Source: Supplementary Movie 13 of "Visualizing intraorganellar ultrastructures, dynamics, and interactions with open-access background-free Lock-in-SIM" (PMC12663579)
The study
The authors develop Lock-in-SIM, a reconstruction method for two-dimensional structured illumination microscopy that removes out-of-focus background from ordinary nine-image acquisitions, and use it to film organelles in living cells.

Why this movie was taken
It is one of the live-cell applications, following mitochondria at super-resolution over several minutes. The cells are cultured human U2OS osteosarcoma cells; no drug treatment or mutation is mentioned. Single panel, one colour: cyan is the mitochondrial label, most likely the dye PKmito DEEP RED, which marks the inner membrane (the movie caption does not name the dye; the paper also films the outer membrane with Tomm20-EGFP). Images are single optical planes, so objects can move in or out of focus. The printed clock runs from 0.00 to 338.23 s, roughly 2.3 s per image if evenly spaced; some frames are repeats. Scale bar 1 µm. Yellow text and arrows were added by the authors.

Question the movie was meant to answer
How do individual mitochondria and their inner membranes behave over several minutes, and what happens where mitochondria lie close to each other?

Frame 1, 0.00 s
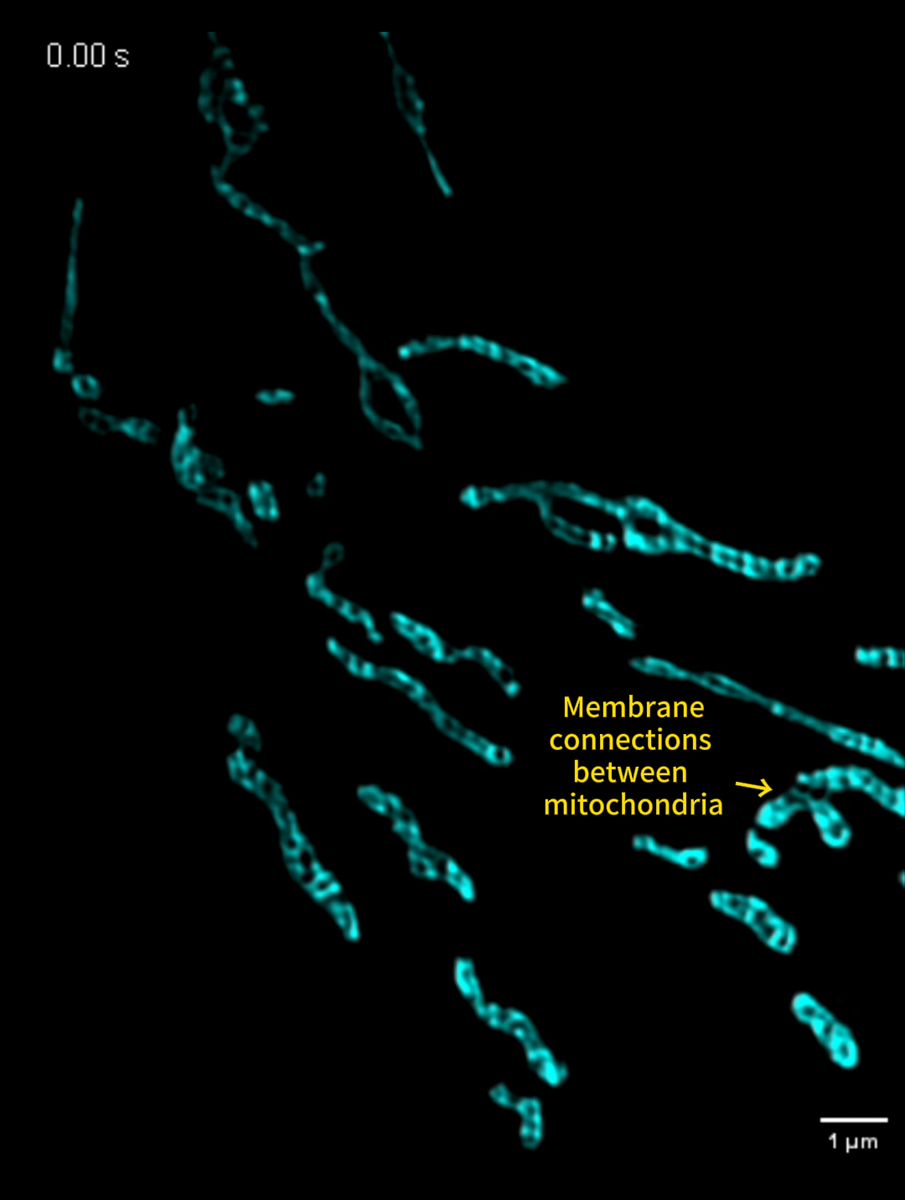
These are mitochondria in a living U2OS cell, and the label, probably an inner-membrane dye, shows the membrane where respiration makes ATP. That membrane lines each organelle and folds inward as cristae, which hold the respiratory chain and ATP synthase around the matrix. In mammalian cells, motors move mitochondria along microtubules, DRP1 divides them, and mitofusins and then OPA1 fuse their outer and inner membranes. The movie asks how cristae and whole organelles rearrange over minutes, and what passes between close neighbours.

At the start the population is mostly separate rods and tubules, most of them under 1 µm to about 5 µm long, with one thread near 7 µm, rather than one continuous network. Many lie roughly parallel, probably along shared microtubule tracks. Cristae cross the thicker tubules like rungs between two bright edges, so the inner membrane looks well folded. Other mitochondria are drawn into thin threads that open into loops, which could be locally widened matrix or tubules splitting and rejoining. At the authors' arrow, fine label-positive strands link a bent mitochondrion to its neighbour. These could be a fusion in progress, a division not yet finished, or a tether; one frame cannot tell, nor show whether the matrices are continuous.

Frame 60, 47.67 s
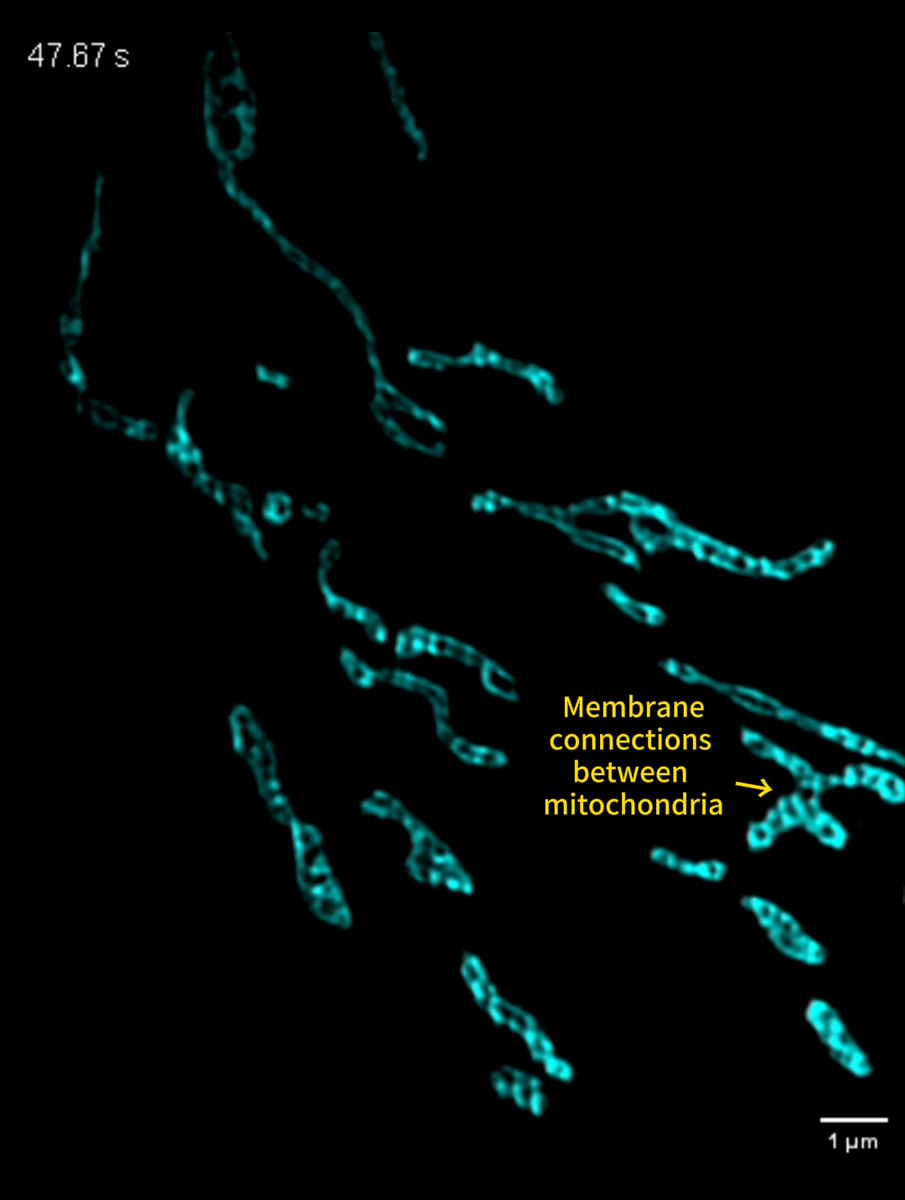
The bent mitochondrion and its upper neighbour turn their thread-like link into a broader junction, which favours fusion or a lasting connection over a division finishing. The neighbour's end first extends across the bent organelle; from about 30 s its tip swings away while the contact holds, leaving an X-shaped, four-armed structure. Microtubule motors could be pulling the tip, with the joined membranes taking the strain. Inner-membrane label crosses the junction, but matrix continuity would need a matrix marker to prove. The neighbour's other arm is now narrow beside the junction, so a later split there is possible.

A small fragment beneath the bent organelle also becomes continuous with one limb by about 20 s, either by fusing or by moving into focus.

Elsewhere, the long thread straightens and its terminal loop ends as an open fork, which fits two branches meeting at their tips better than a swollen matrix. Another tubule widens into a ring at its end, while cristae remain visible in the thicker mitochondria.

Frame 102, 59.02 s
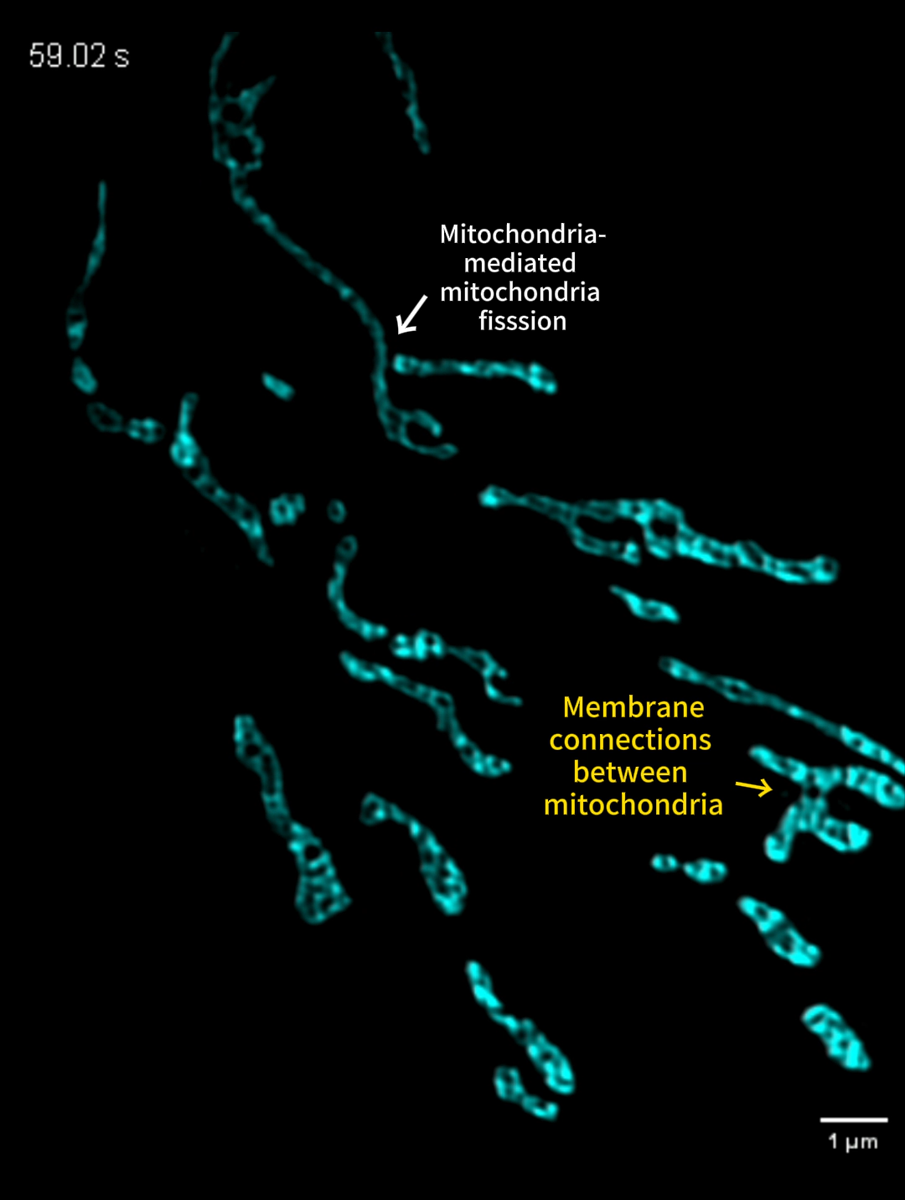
The straight rod has come end-on against the side of the long thread, at the place the authors now mark for mitochondria-mediated fission. Its tip advances and the thread shifts to meet it, closing a gap of about 0.5 µm to near the resolution limit. The thread is still unbroken, so this is an approach and not yet a division. In other cells, mechanical force on a mitochondrion, for example from a motile pathogen or an external probe, recruits the fission machinery (PMC5679753). A moving neighbour could act the same way here, though an ER tubule, unlabelled here, could also set the site. Beyond the contact, the thread's fork opens into a pincer.

Elsewhere, a small dumbbell-shaped mitochondrion, continuous at 52 s, thins at its waist until the neck falls below detection at 59 s. One image cannot tell a division from a neck too fine or too far from focus to see. The terminal ring noted earlier opens into a hook with a thin tail, so that loop was short-lived. The X-shaped junction holds while its arms swing, showing that the connection tolerates movement.

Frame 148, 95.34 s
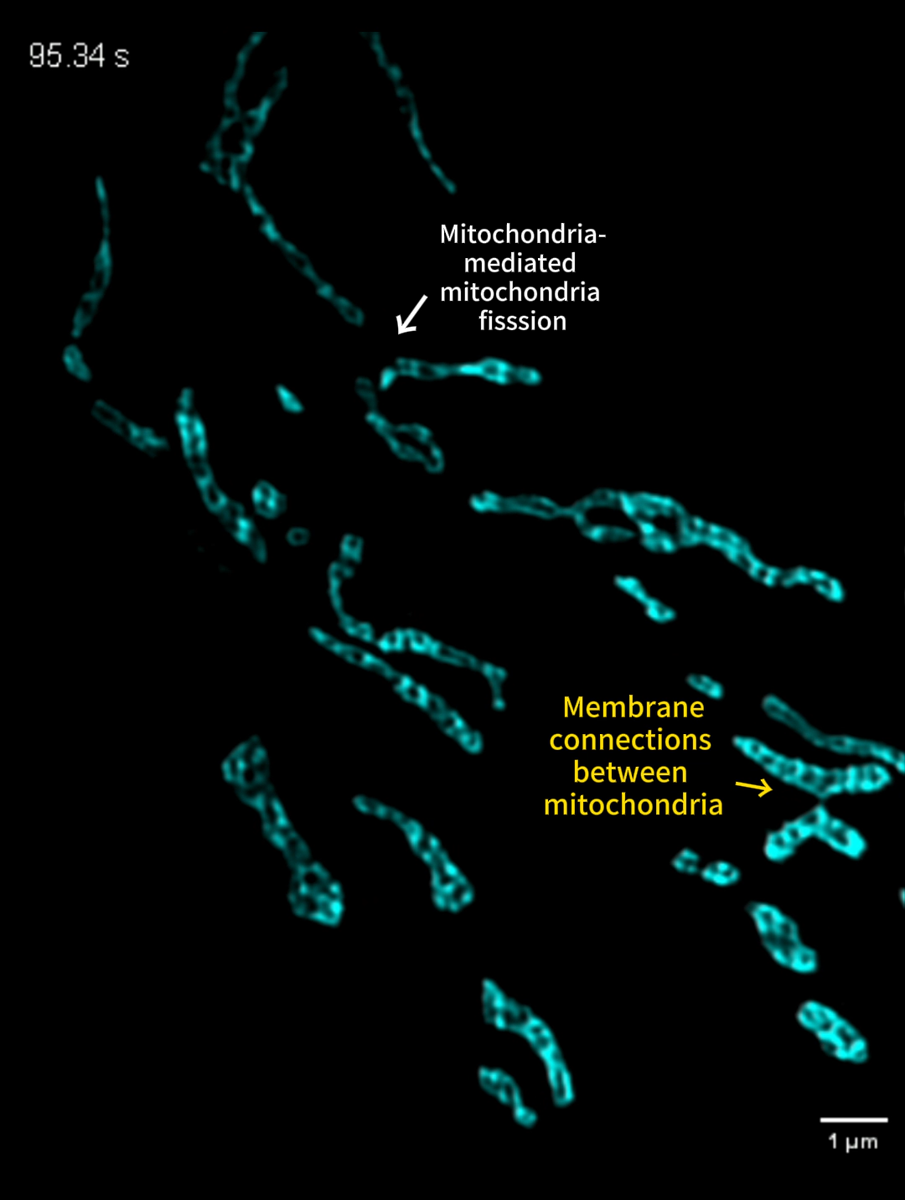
The long thread divides close to where the rod's tip pressed against it. It is intact at 63 s, constricted there at 68 s and broken by 70 s; the upper piece draws back while the short daughter stays beside the rod tip and its pincer folds into a loop. The order, contact then scission, fits the authors' neighbour-mediated fission, perhaps with DRP1 constricting a strained site, but one event cannot prove cause. In the paper's companion two-colour movie, Drp1 spots do sit where one mitochondrion parts beside a touching neighbour.

A second division occurs by 82 s, when a nearby long tubule sheds a tip fragment of about 0.5 µm. In other cells, such peripheral fission often sorts damaged material for mitophagy; nothing here shows this fragment's fate. The ring-bearing mitochondrion also extends a thin side tubule, seen at 79 s, and takes it back by 86 s, as a brief motor pull would do.

The X-shaped junction narrows from about 82 s into a fine neck, with both membranes drawn to points as the partners separate. That suggests tension and weakens the case for a lasting connection; transient fusion or tethering fits better.

The dumbbell's neck is visible again from 61 s, then fades from about 88 s. Its halves stay almost touching, so division is not established.

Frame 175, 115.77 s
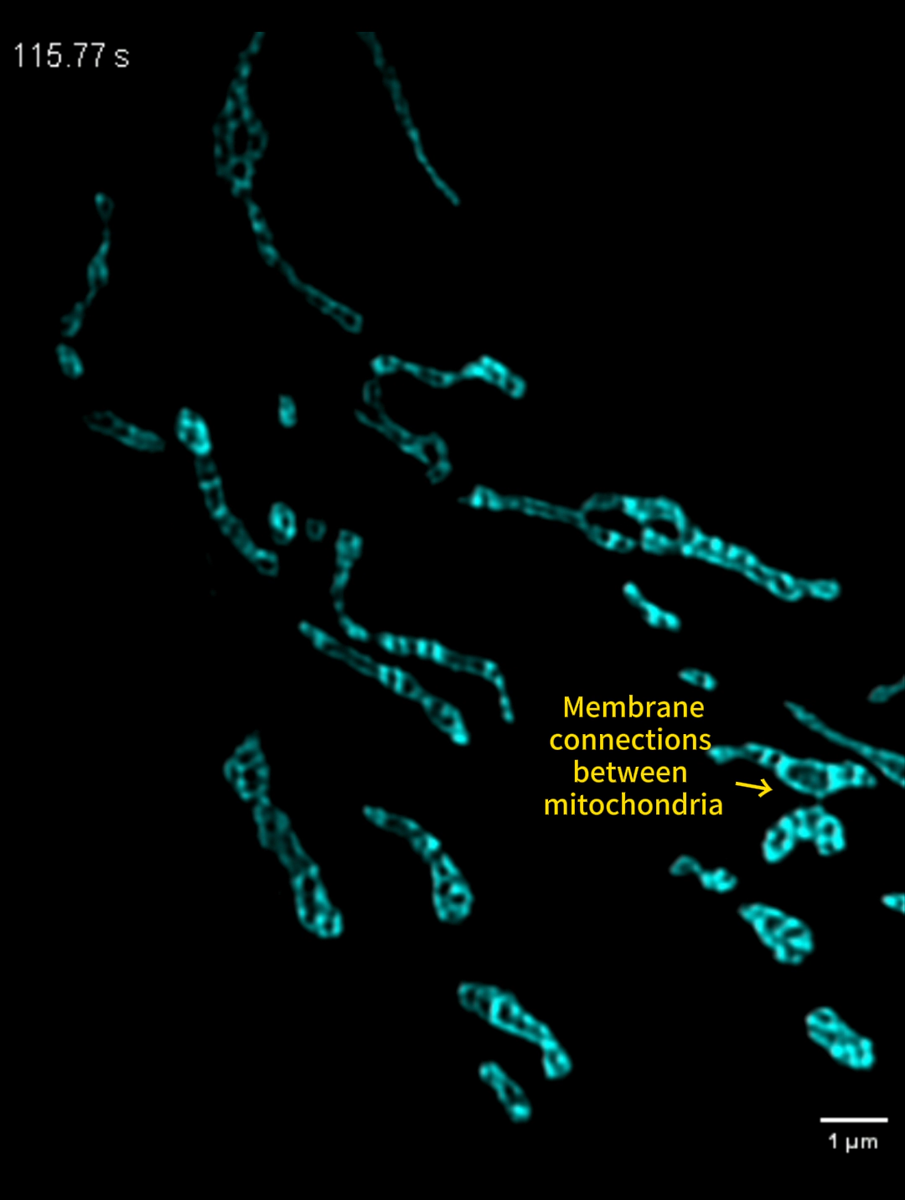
The neck joining the X-shaped pair thins to a faint strand that can still be traced at 116 s. The upper partner keeps a short stub facing the lower one, which has relaxed from a peaked V into a rounded arch. That rounding suggests less tension on the link, but the strand shows that it has not visibly parted. The upper partner's middle also widens around a dark, crista-poor space, perhaps as cristae shift or matrix swells locally.

The cut thread stays cut for over 40 s, supporting true scission. Its daughter remains beside the rod's tip, its loop narrows, and it grows a short side prong, so its membrane keeps remodelling.

Near the cell's small fragments, another tubule draws in a narrow neck below a widened head. Label crosses the neck throughout, so this is a constriction and not a division. In the upper network, a free side branch folds back onto its parent to close a loop, by fusion or overlap.

The dumbbell's halves are visibly joined again from about 111 s. Either a neck too thin or too far from focus to see persisted, or the halves reconnected.

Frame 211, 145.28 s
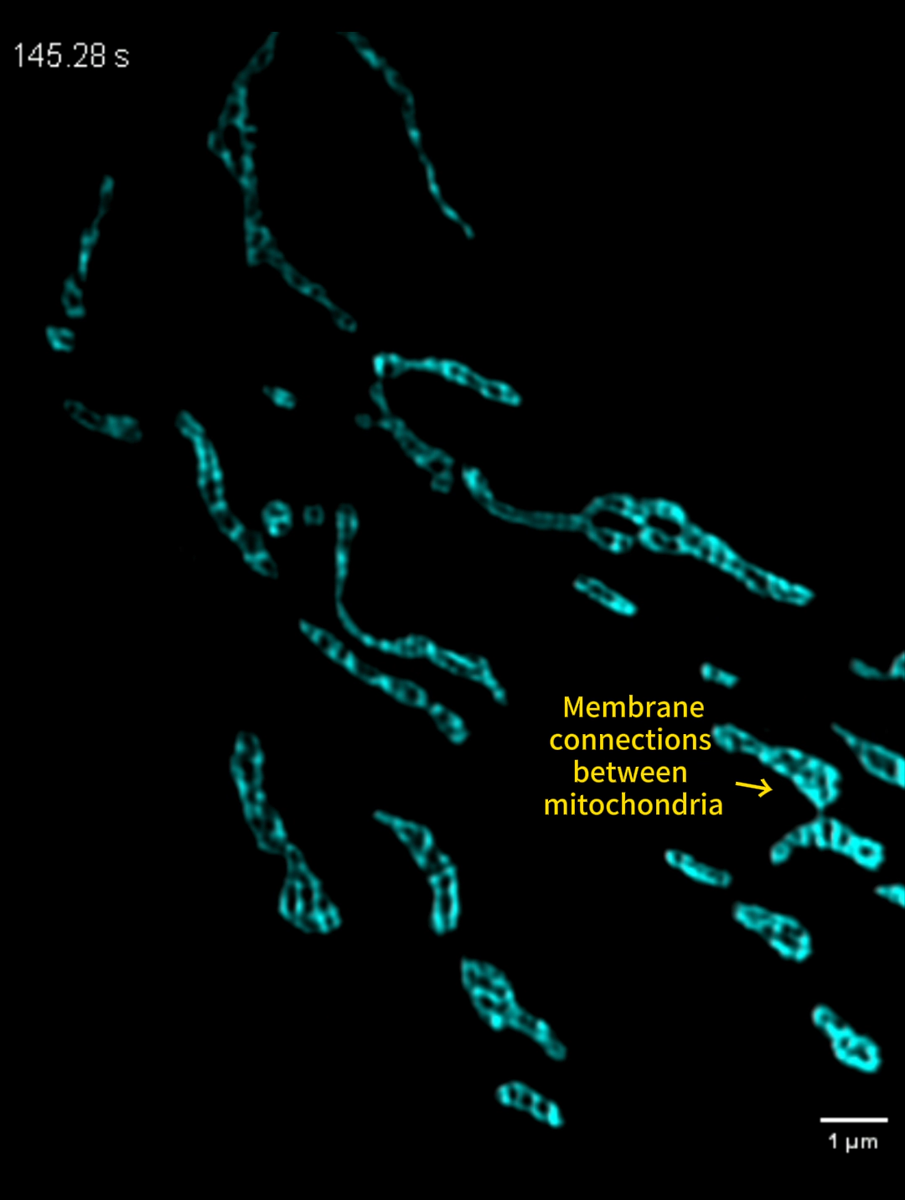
The fine strand between the X-shaped pair fades to the detection limit at 125 to 127 s, then returns as a faint thread by 129 s and a clear neck by 141 s. The strand may have persisted below detection or out of focus, or the partners may have reconnected. Meanwhile the upper partner draws in its free arm and tapers toward the neck, while the lower one unfolds its curled limb and is again peaked beneath it. That matched pointing suggests the strand carries load.

Two constrictions relax. The tubule with the widened head regains a more even width, and the dumbbell becomes a smooth rod. In U2OS cells, many DRP1 spots narrow a mitochondrion without dividing it during observation (PMC4755738), which could explain this, although these necks may instead have been passive.

The severed thread's daughter now seems linked to the rod's tip, by fusion or unresolved contact, while its upper piece remains separate.

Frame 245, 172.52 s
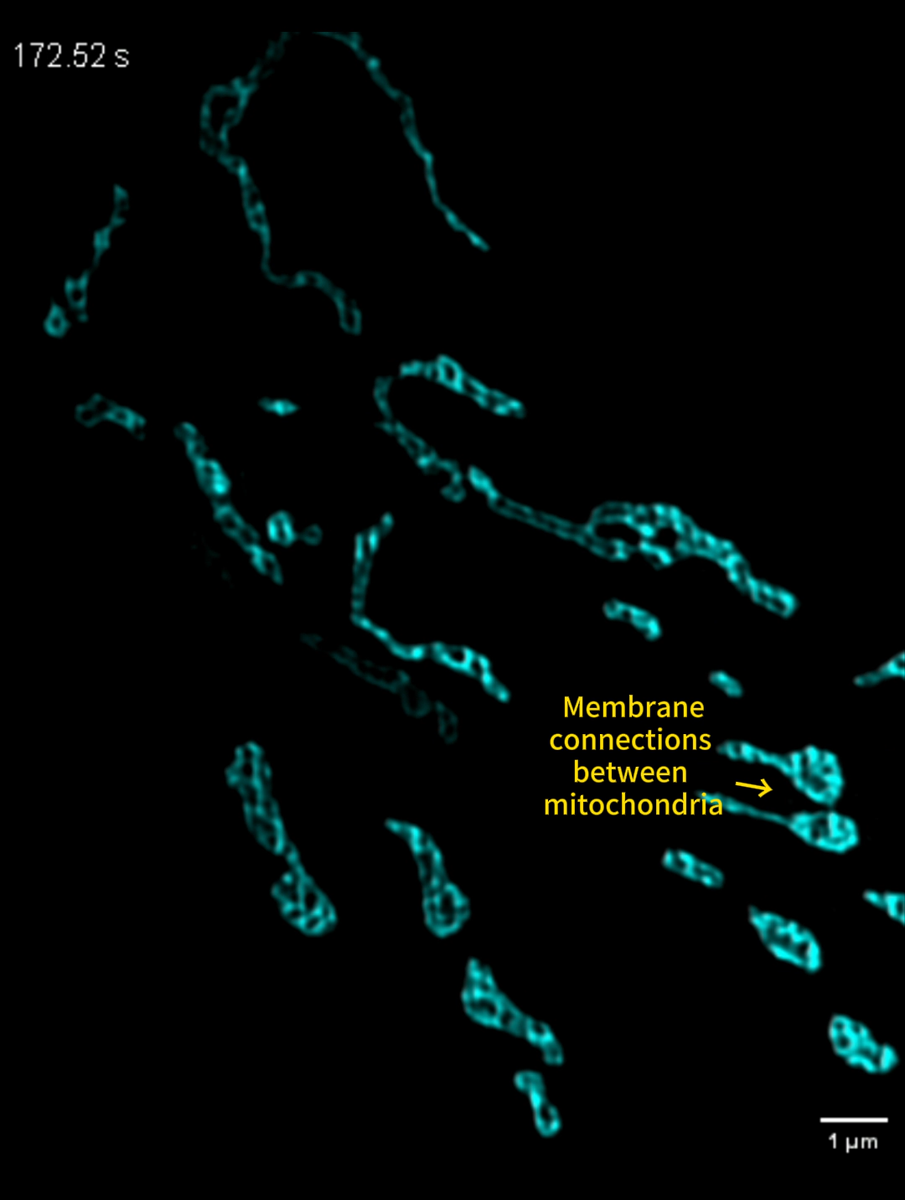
The linked pair reshapes around its contact, each partner becoming a tadpole with a broad, crista-packed head and a thin tail. The visible link drops out at 152 to 154 s and is back by 157 s in the same place, so an invisible strand may span such gaps. The lower mitochondrion straightens its curled limb by 159 s, then draws it out more than 0.5 µm into a narrow tubule by 172 s. A motor pulling one end along a microtubule would produce this, with the contact or dense cristae perhaps holding the head back. The heads come almost edge to edge, still touching at a small point, so separating tension no longer dominates.

The severed thread's daughter and the rod's tip part by about 163 s, so their link until then was probably contact or brief tethering rather than lasting fusion.

A mitochondrion in mid-field fades progressively from about 150 s while its neighbours stay bright. It may be leaving the focal plane, or losing dye, possibly through depolarization; its still-resolved outline does not settle which.

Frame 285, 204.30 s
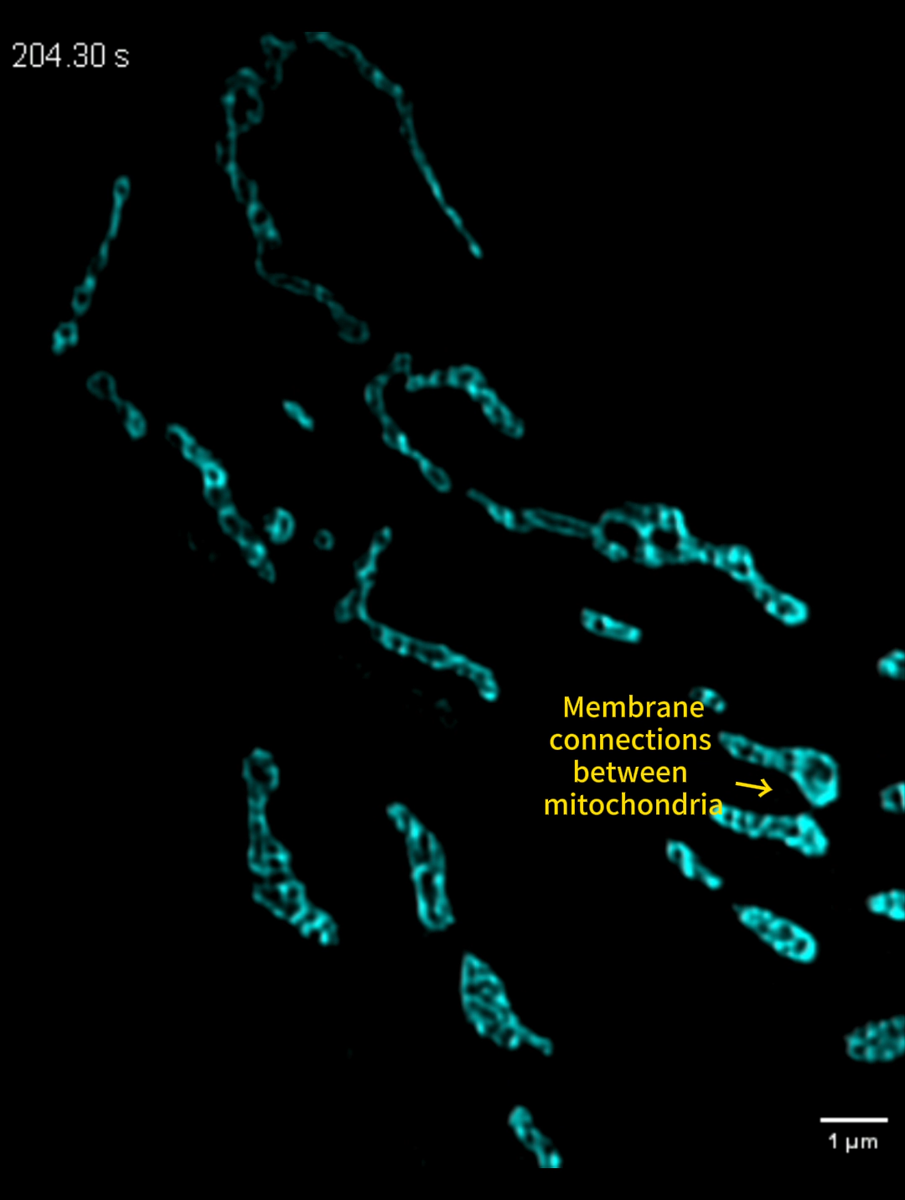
The lower partner of the linked pair redistributes its contents from head to tail: its thin tail refills between about 182 and 188 s into a thicker tubule crossed by cristae, while the head shrinks. The tail does not clearly lengthen, so matrix and inner membrane have probably flowed into it as tension eased. Any motor pull that drew it out was therefore temporary. The heads stay joined at one corner until about 200 s, then a narrow gap opens by 204 s; this link has reappeared before, so lasting separation remains unproven. The upper partner's head also rearranges its cristae, leaving a darker interior.

The rod and the severed thread's daughter meet again by about 195 s. The rod's tip now lies against the side of the daughter's stem, just below the stem's end, and label runs unbroken between them to 204 s. This could start a tip-to-side fusion, but contact below the resolution limit would look the same.

Another tadpole-shaped mitochondrion below evens into a tubule, suggesting that such swellings are often passing states. Its neighbour narrows at its middle without dividing.

The fading mitochondrion almost vanishes, its remaining outline breaking into dim patches; focus loss and dye loss remain possible.

